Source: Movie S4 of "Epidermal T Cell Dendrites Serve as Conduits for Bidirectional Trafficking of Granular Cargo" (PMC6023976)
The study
The authors label intracellular granules in the ear skin of living, anaesthetised mice and use time-lapse confocal microscopy and fluorescence recovery after photobleaching (FRAP) to study granule behaviour in dendritic epidermal T cells (DETCs) at steady state.

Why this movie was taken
It is the comparison for DETCs. It shows dermal cells that are not DETCs and whose type is not identified, in the ear of an IL2p8-GFP mouse (GFP is not evident here). Cholera toxin subunit B-AF555 (CTB, binds ganglioside GM1) was injected into the skin and internalised; the steady-state protocol waits at least 6 days before imaging. The orange scale appears to be CTB-AF555 intensity. There are two panels; white rectangles mark the photobleached areas, a dendrite end or a mid-body (from the images, apparently top and bottom respectively). Clock 00:00 to 10:00 min:sec; frame interval not stated for this movie. Scale bar 10 µm.

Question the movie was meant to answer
Does CTB fluorescence return to a bleached dendrite end or mid-body of these cells within the recording, and if so how fast and from where?

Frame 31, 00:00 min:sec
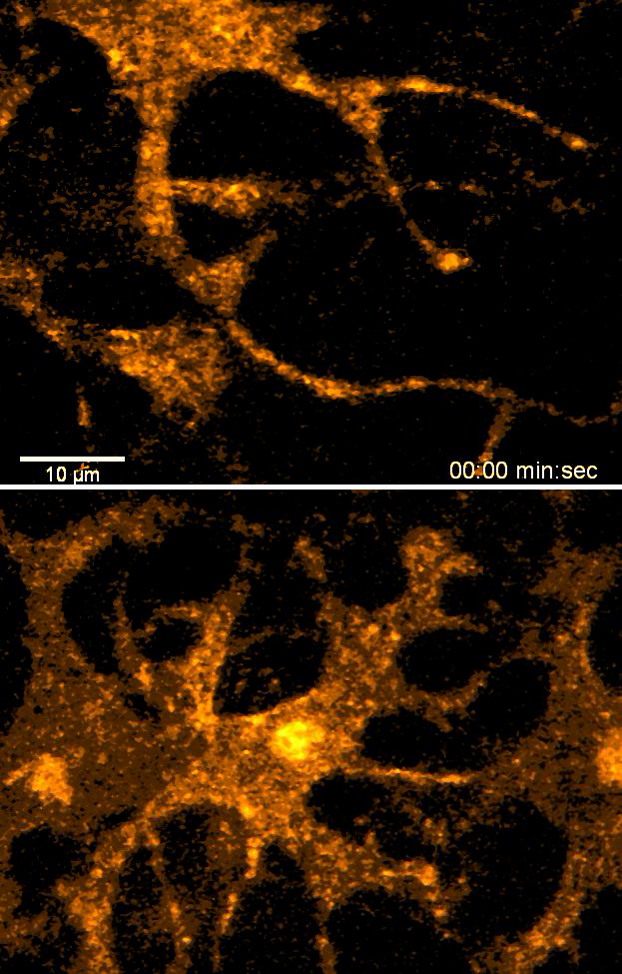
These are dermal cells of unidentified type in a living mouse ear, with branched bodies that extend long processes between their neighbours. They have taken up cholera toxin B (CTB), whose pentamer binds several GM1 gangliosides at once. In other cells, CTB-GM1 is endocytosed and sorted through endosomes to the Golgi, recycled to the surface or sent to lysosomes. If the usual wait of at least six days was kept, the label reports where these membranes settle in the long term rather than fresh uptake.

At this moment the label is spread through bodies and processes as a fine, mottled signal. In the upper cells it runs along thin processes, one ending in a brighter bulb; in the lower cell it is concentrated in a compact mid-body cluster a few micrometres across, probably juxtanuclear endosomes, lysosomes or Golgi, though no organelle marker confirms this. Neighbouring cells hold similar clusters.

Both regions still carry label and no bleach rectangle is drawn, so this looks like the pre-bleach state. Bleaching will destroy the fluorophore locally, so any return must come from unbleached CTB, by diffusion within continuous membrane or by vesicle transport. Little return would suggest that the CTB is held in compartments that exchange slowly.

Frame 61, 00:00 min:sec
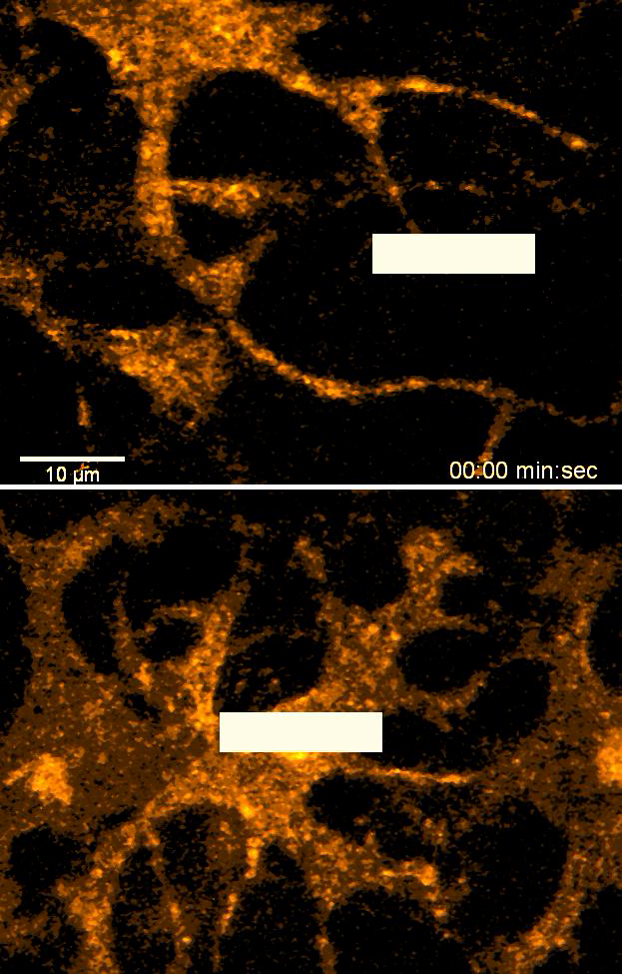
The cells themselves have not changed. Everything outside the two rectangles matches the previous image and the clock still reads 00:00, so the filled boxes are drawn over the pre-bleach view and hide any loss of CTB fluorescence beneath them.

Their placement sets up two different supply problems. In the upper cell the box, about 15 by 4 µm, covers the bulb and last stretch of a dendrite, so replacement CTB would have to come along the one thin shaft visible in this plane. In the lower cell the box covers most of the mid-body cluster but leaves its lower rim and the surrounding labelled cytoplasm, a nearby reservoir on several sides.

In other cells, mobile CTB-GM1 in plasma membrane typically diffuses a few micrometres within seconds to minutes, so ten minutes should reveal a freely connected pool. CTB held in separate endosomes or lysosomes would return only as vesicles move in or fuse.

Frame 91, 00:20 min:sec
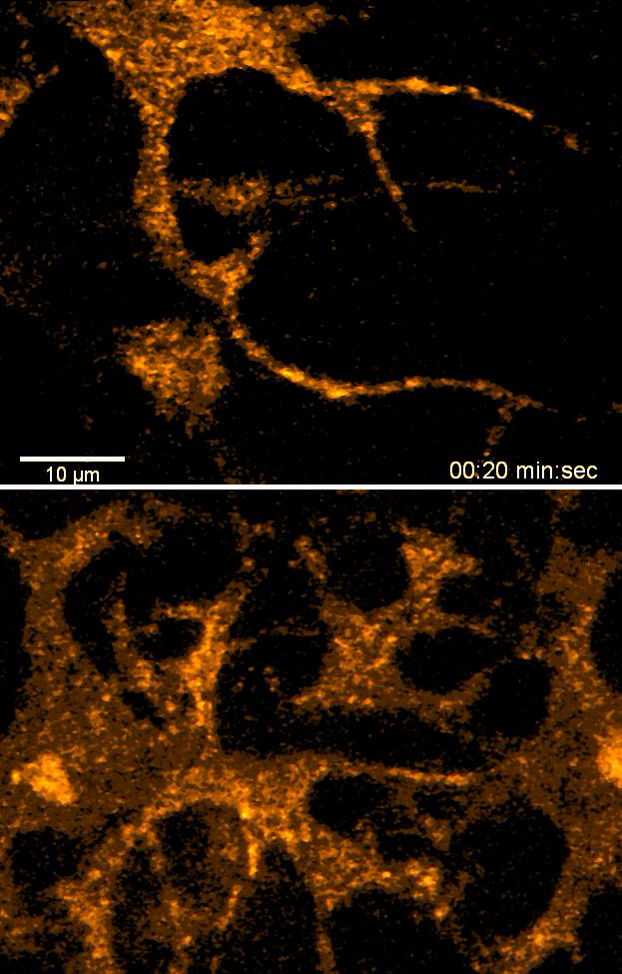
Bleaching has destroyed the CTB-AF555 signal in both targets, and neither has visibly refilled by 20 seconds. In the upper cell the dendrite's bulb and last stretch are dark, while the shaft still carries label almost to the edge of the bleached area. In the lower cell the mid-body cluster is gone, leaving a dark gap between the labelled cytoplasm below and the branch above. The cells have probably not been cut: the gap follows the bleach box, and clusters in neighbouring cells persist.

The gap's fairly sharp border, with no obvious inflow, argues against a large, rapidly mixing pool, but the delay since bleaching is unknown and slower exchange remains possible. The cluster's lower rim, which I had counted as a reservoir, has also lost its bright signal, perhaps through bleaching beyond the box or exchange within the cluster. Some unbleached processes in the upper field also faded, suggesting a small focus shift, so faint recovery at the thin dendrite will need caution.

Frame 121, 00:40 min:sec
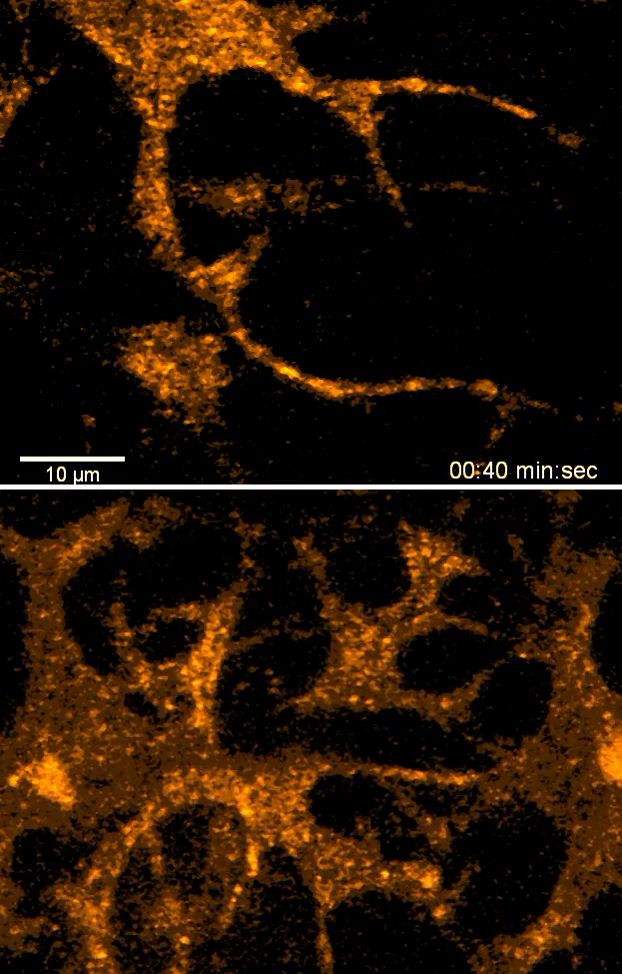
Neither bleached region has regained much CTB in the extra 20 seconds, so these cells are not supplying it from a large, fast-mixing pool. In the lower cell, the mid-body gap keeps much the same width and border. Its lower side, next to the labelled cytoplasm, is marginally brighter, too small a change to call recovery from one interval. The gap is not uniform: within the bleached area the label is hardly above that of the empty spaces between cells, while a strip just below it, also dimmed by the bleach, holds a faint, even signal. That strip could be partly bleached CTB, out-of-focus light or a small mobile fraction that returned before 00:20.

In the upper cell, the bleached dendrite end has not refilled. A spot on the long, thin process has brightened near its fork, perhaps a CTB-bearing vesicle moving or coming into focus, but one frame cannot show transport.

The compact clusters in neighbouring cells persist, consistent with CTB held in discrete, slowly exchanging compartments. Forty seconds is still too short to exclude vesicle delivery over minutes.

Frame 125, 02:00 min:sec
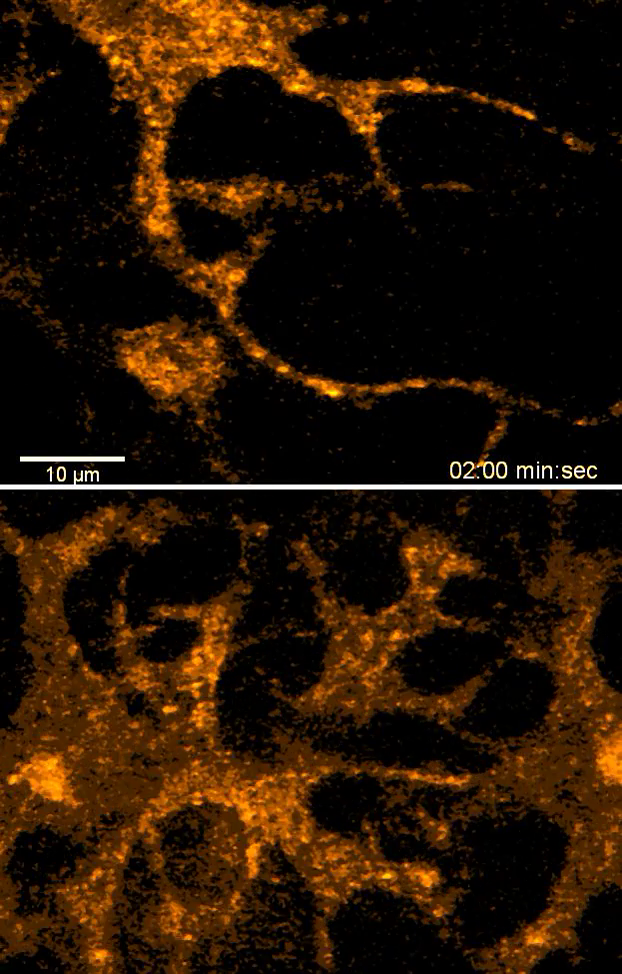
By two minutes the lower cell has begun to refill its bleached mid-body with dim CTB. No compact cluster has re-formed, but the former cluster site has risen from almost nothing to roughly a tenth of its original displayed brightness. The side of the gap facing the labelled cytoplasm below is brightest, so CTB probably spreads in mainly from there, by slow diffusion in membrane or exchange of small vesicles. The unbleached cytoplasm beneath has not brightened and empty spaces between cells stay dark, which argues against a general change in brightness. A rounded, dim area lower in the field has also gained label, however, so a focus shift may add a little. In the upper cell no bright dendrite bulb has returned.

The long upper process is now visible beyond its fork, and its side branch looks more continuous. That is probably existing membrane coming into focus, since no tip can be followed growing outward. The spot near the fork that I suggested might be a vesicle no longer stands out, so it gives no evidence of transport.

Neighbouring clusters stay in place, so most CTB is probably held in compartments that exchange slowly over minutes.

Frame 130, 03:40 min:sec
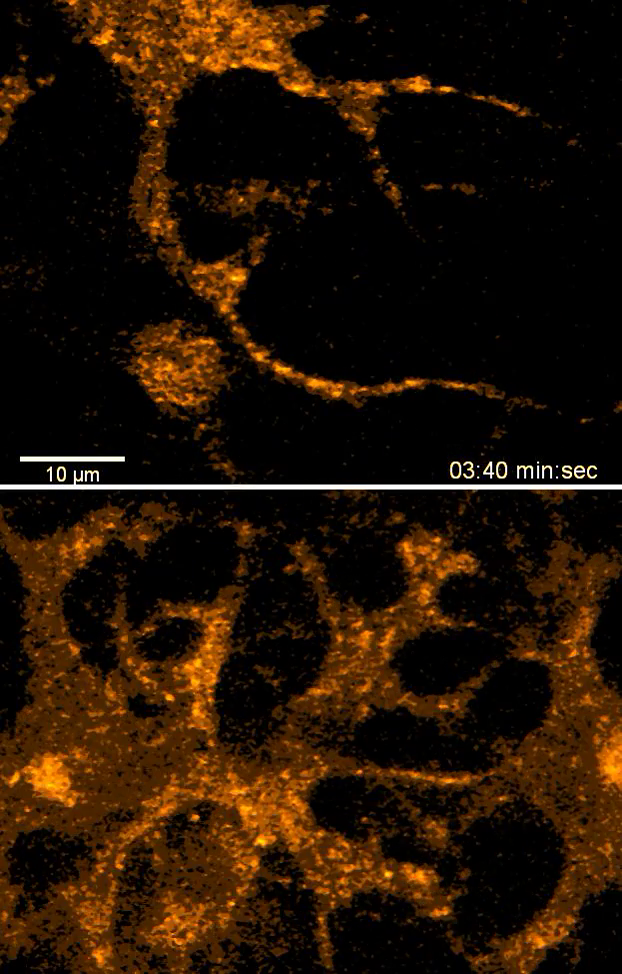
The lower cell keeps refilling its mid-body slowly: by 03:40 the former cluster site carries diffuse CTB at about a fifth of its original displayed brightness, and the gap is crossed by dim label from the cytoplasm below to the branch above. The increase is gradual, without a sharp front, as expected of slow diffusion or of many small exchanges rather than arrival of one large organelle. No compact cluster has re-formed, and no bright bulb has returned to the upper cell's dendrite end. Some of the stored CTB is therefore mobile over minutes, but most is not, while the bright clusters in neighbouring cells hold their places.

In the upper cell, the thick process and its side branches keep their CTB until 03:20, then dim together within 20 seconds, as the distal fork of the long process fades. The base of that process, which had appeared detached from about 02:40, looks continuous again. Such simultaneous loss and gain fits tissue shifting through focus, rather than CTB loss, retraction or severing. In the lower field, a diffuse patch in a neighbouring cell's body becomes clearer, probably for the same reason, so focus may also contribute to the gap's brightening.

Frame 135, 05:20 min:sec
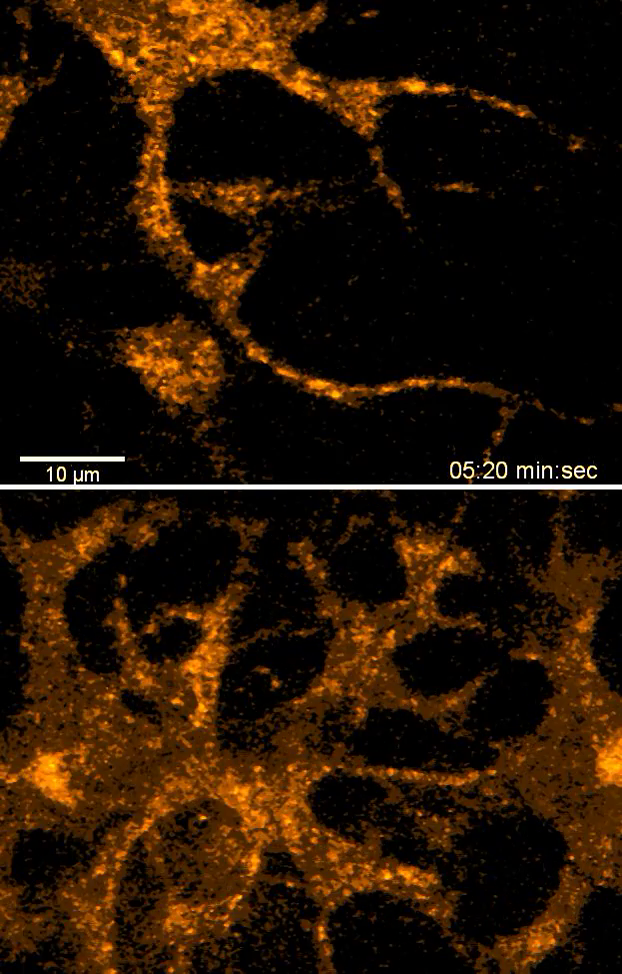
By 05:20 the lower cell holds the dim CTB it has regained in the mid-body, but refilling has slowed: the former cluster site is still only about a quarter as bright as before bleaching on the displayed scale. The returned label is diffuse and strongest where the cluster lay, and no compact cluster has re-formed. A modest mobile fraction is therefore likely, possibly in surface membrane or small endosomes, while most CTB probably sits in slowly exchanging endosomal or lysosomal compartments. The upper cell has not rebuilt its dendrite's bright bulb.

A short, isolated streak in the upper field persists without steady brightening. It lies outside the bleached area, in line with the middle side process, and label was there before bleaching, so it is probably a stretch of that process passing through the plane and says nothing about dendrite recovery.

The unbleached middle side process brightens, and the long process's distal fork reappears where it was before. This reversibility supports the earlier focus-shift reading over retraction and regrowth. Neighbouring cells' bright clusters stay in place, so CTB has not been lost generally.

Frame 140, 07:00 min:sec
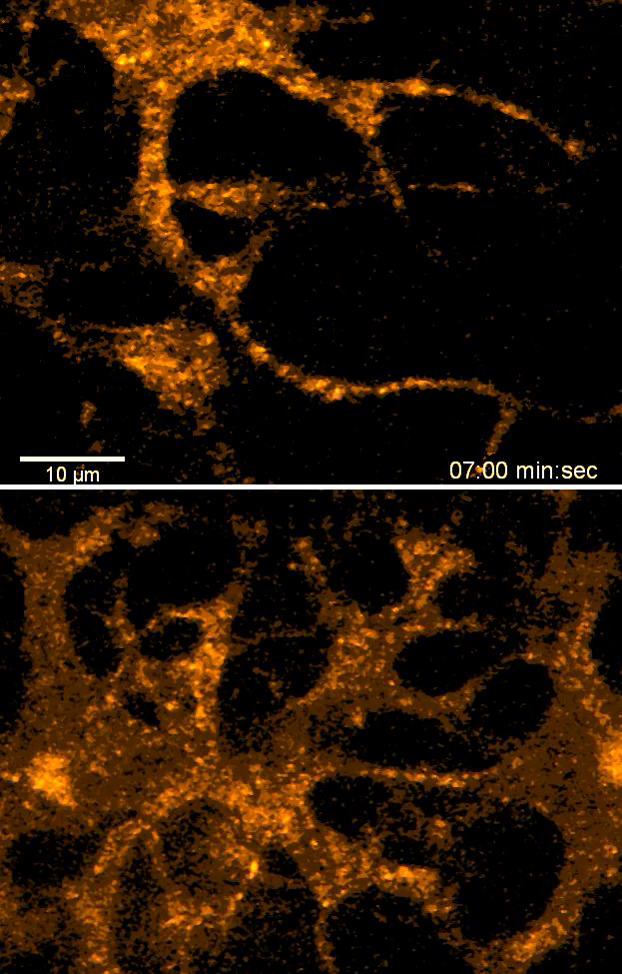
By seven minutes the lower cell has added slightly more CTB to its bleached mid-body, now a dim, diffuse patch a little over a quarter as bright as the lost cluster on the displayed scale, and still without a compact cluster. Small bright grains in the branch change from frame to frame, so they cannot be followed as vesicles. One compact spot beside the rounded, dim area below the gap stays almost in place, as expected of a tethered or slow-moving endosome or lysosome, though its identity is unknown.

In the upper cell, faint specks of CTB now appear inside the bleached area, along the former course of the dendrite between the end of its shaft and the old bulb site. They stand out first as one small speck at about 06:20 and are still there at 07:00. Around 03:00, when the cell's thick process was about equally bright, this stretch was nearly empty, so a slight return from the shaft is likely, though a small focus change could still reveal incompletely bleached membrane. No bulb has re-formed.

The uppermost side process becomes more continuous out to a bright terminal spot. That spot was already faintly present at 05:20 and its link to the shaft comes and goes, so this is not clear outgrowth or CTB delivery. A neighbouring cell's edge and another fine process also become clearer, favouring a focus shift.

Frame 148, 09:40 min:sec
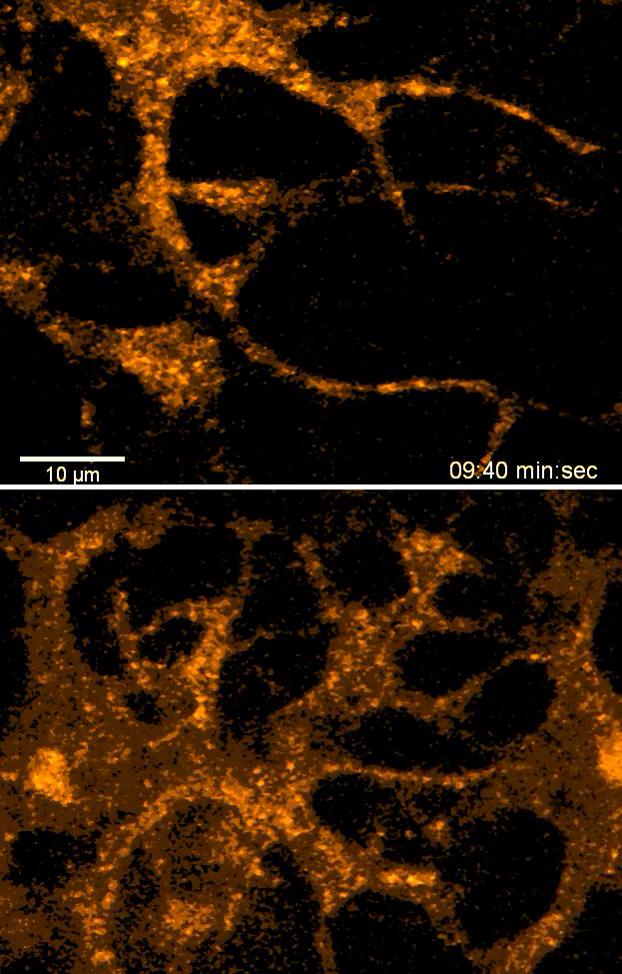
At 09:40 the lower cell's mid-body holds a dim, diffuse CTB patch, strongest at the former cluster site and about a third as bright as the lost cluster on the displayed scale. Its increase since 07:00 is small, although brighter cytoplasm lies just below it, while neighbouring cells' clusters stay bright and in place. No compact cluster has re-formed. This supports a modest mobile fraction beside a larger store in slowly exchanging compartments, probably endosomal or lysosomal.

In the upper cell, the bleached dendrite end keeps showing faint CTB: specks and, around 08:00, a thin broken strand run from the shaft toward the old bulb site. This stretch remains below a tenth of its original displayed brightness and does not grow steadily, so supply along the dendrite is slight. Faint label beyond the isolated streak resembles what was there before bleaching, as expected if focus has returned. The uppermost process reaches slightly farther, within its earlier fluctuation, so outgrowth is not shown.

The compact spot I suggested was tethered stays put through 08:40, then fades by 09:40; it may have moved out of focus, so lasting tethering is not established.

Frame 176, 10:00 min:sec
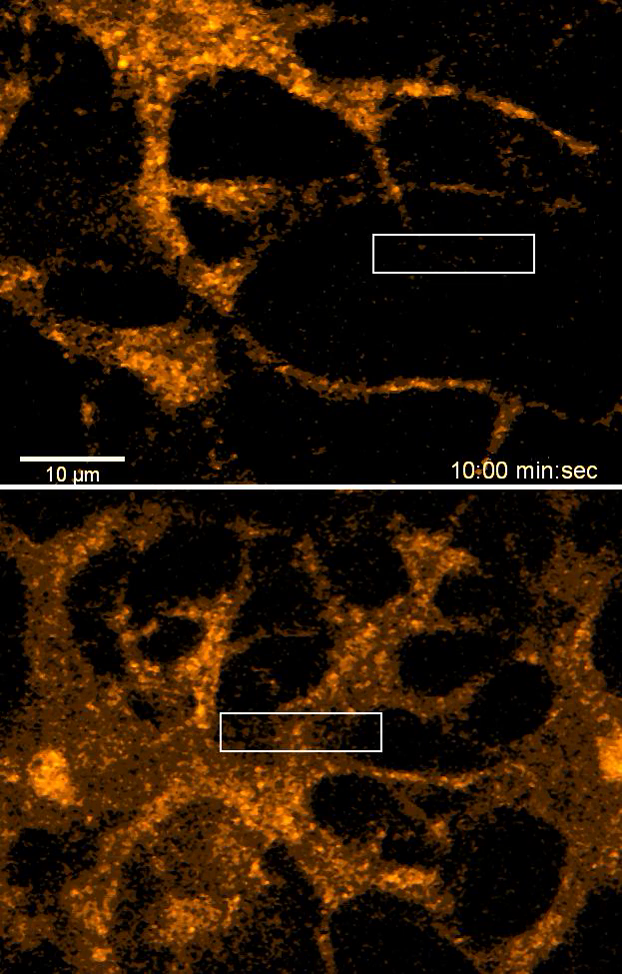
At ten minutes neither bleached region has regained its original CTB store, but neither is wholly empty. In the upper cell the redrawn box holds only scattered specks, a few of them near the dendrite's former course, although the thin labelled shaft ends just short of its edge. Supply to the dendrite end has therefore been slight, and the bulb has not been refilled.

In the lower cell the box contains dim label with a brighter strand between the branch and the cytoplasm below. The strand lies where dim CTB has been accumulating for several minutes, at the former cluster site, so it continues that slow return rather than appearing now. It remains much dimmer than the lost cluster and has no compact core.

These cells therefore show partial recovery at the mid-body and only a trace at the dendrite end over ten minutes. Adjoining cytoplasm is the likely source at the mid-body, though no vesicle was followed across. Most CTB is probably in slowly exchanging compartments, and an unbleached organelle entering over a longer period remains possible.

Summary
These branched dermal cells of unidentified type hold internalised CTB in two visible forms: mottled label through bodies and processes, and brighter local stores. At 00:00 the upper cell has a bright bulb at a dendrite end and the lower cell a compact mid-body cluster, perhaps juxtanuclear endosomes, lysosomes or Golgi. By 00:20 bleaching has removed both.

The two sites then differ. In the mid-body, dim, diffuse label returns gradually: the former cluster site rises from about 4% of its original displayed brightness at 00:20 to about a fifth by 03:20, then slowly to about a third by 09:40. The compact cluster never re-forms, while neighbouring cells keep theirs. The dendrite end stays empty for about five minutes, then shows faint specks along its former course from about 06:20, still below a tenth of the original.

Processes in the upper field fade abruptly by 03:40 and return by 07:00 in the same places, as expected of a focus shift. The cells probably hold most stored CTB in slowly exchanging compartments, with a modest mobile fraction.

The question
CTB returns partly to the mid-body and barely to the dendrite end. In the mid-body most of the gain comes in the first three to four minutes. The side of the gap facing the cytoplasm below leads, so that cytoplasm is the likely source, though no vesicle was followed across. Unbleached cytoplasm and empty spaces stay constant meanwhile, so a general brightening does not explain it; focus drift or an overlapping cell could still contribute, since a nearby rounded area also gained label.

At the dendrite end the trace appears between the shaft and the old bulb site, and was absent around 03:00, when the cell's thick process was about equally bright. Slight supply from the shaft is likely, but the bulb is not rebuilt. On the surface of COS-7 cells, CTB diffuses at about 0.17 µm²/s and about 80% is mobile (PMC3325267), which would largely refill areas this size within minutes. The recovery here is much less complete. Percentages are of displayed brightness, and each site was tested once.

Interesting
First, the mid-body may contain two CTB pools, since dim label returns without the cluster. The mobile pool could be surface membrane or small endosomes, and the cluster a long-lived lysosomal or Golgi store. Confidence is moderate for both the slow exchange of the cluster and the mobile pool. Organelle markers with longer, drift-corrected volumetric FRAP would test both.

Second, the bleached dendrite carried a terminal bulb, and the uppermost process also has a bright tip at 00:00 and 07:00. Tips may hold CTB-bearing organelles that are seldom replaced, or may simply be thicker. In the study's DETC movie with the same label, a bleached dendrite end looks empty at 329 seconds but holds discrete granules at 1,485 seconds, so ten minutes may be too short to see organelles arrive. Confidence is low. A membrane or volume marker, and photoactivating label in the shaft, would test this.

Third, the main processes keep their paths for ten minutes, so these cells look sedentary, as resident macrophages or fibroblasts might be. Confidence is moderate for stability and low for identity. Imaging for hours in lineage-reporter mice, or staining afterwards for macrophage and fibroblast markers, would test this.

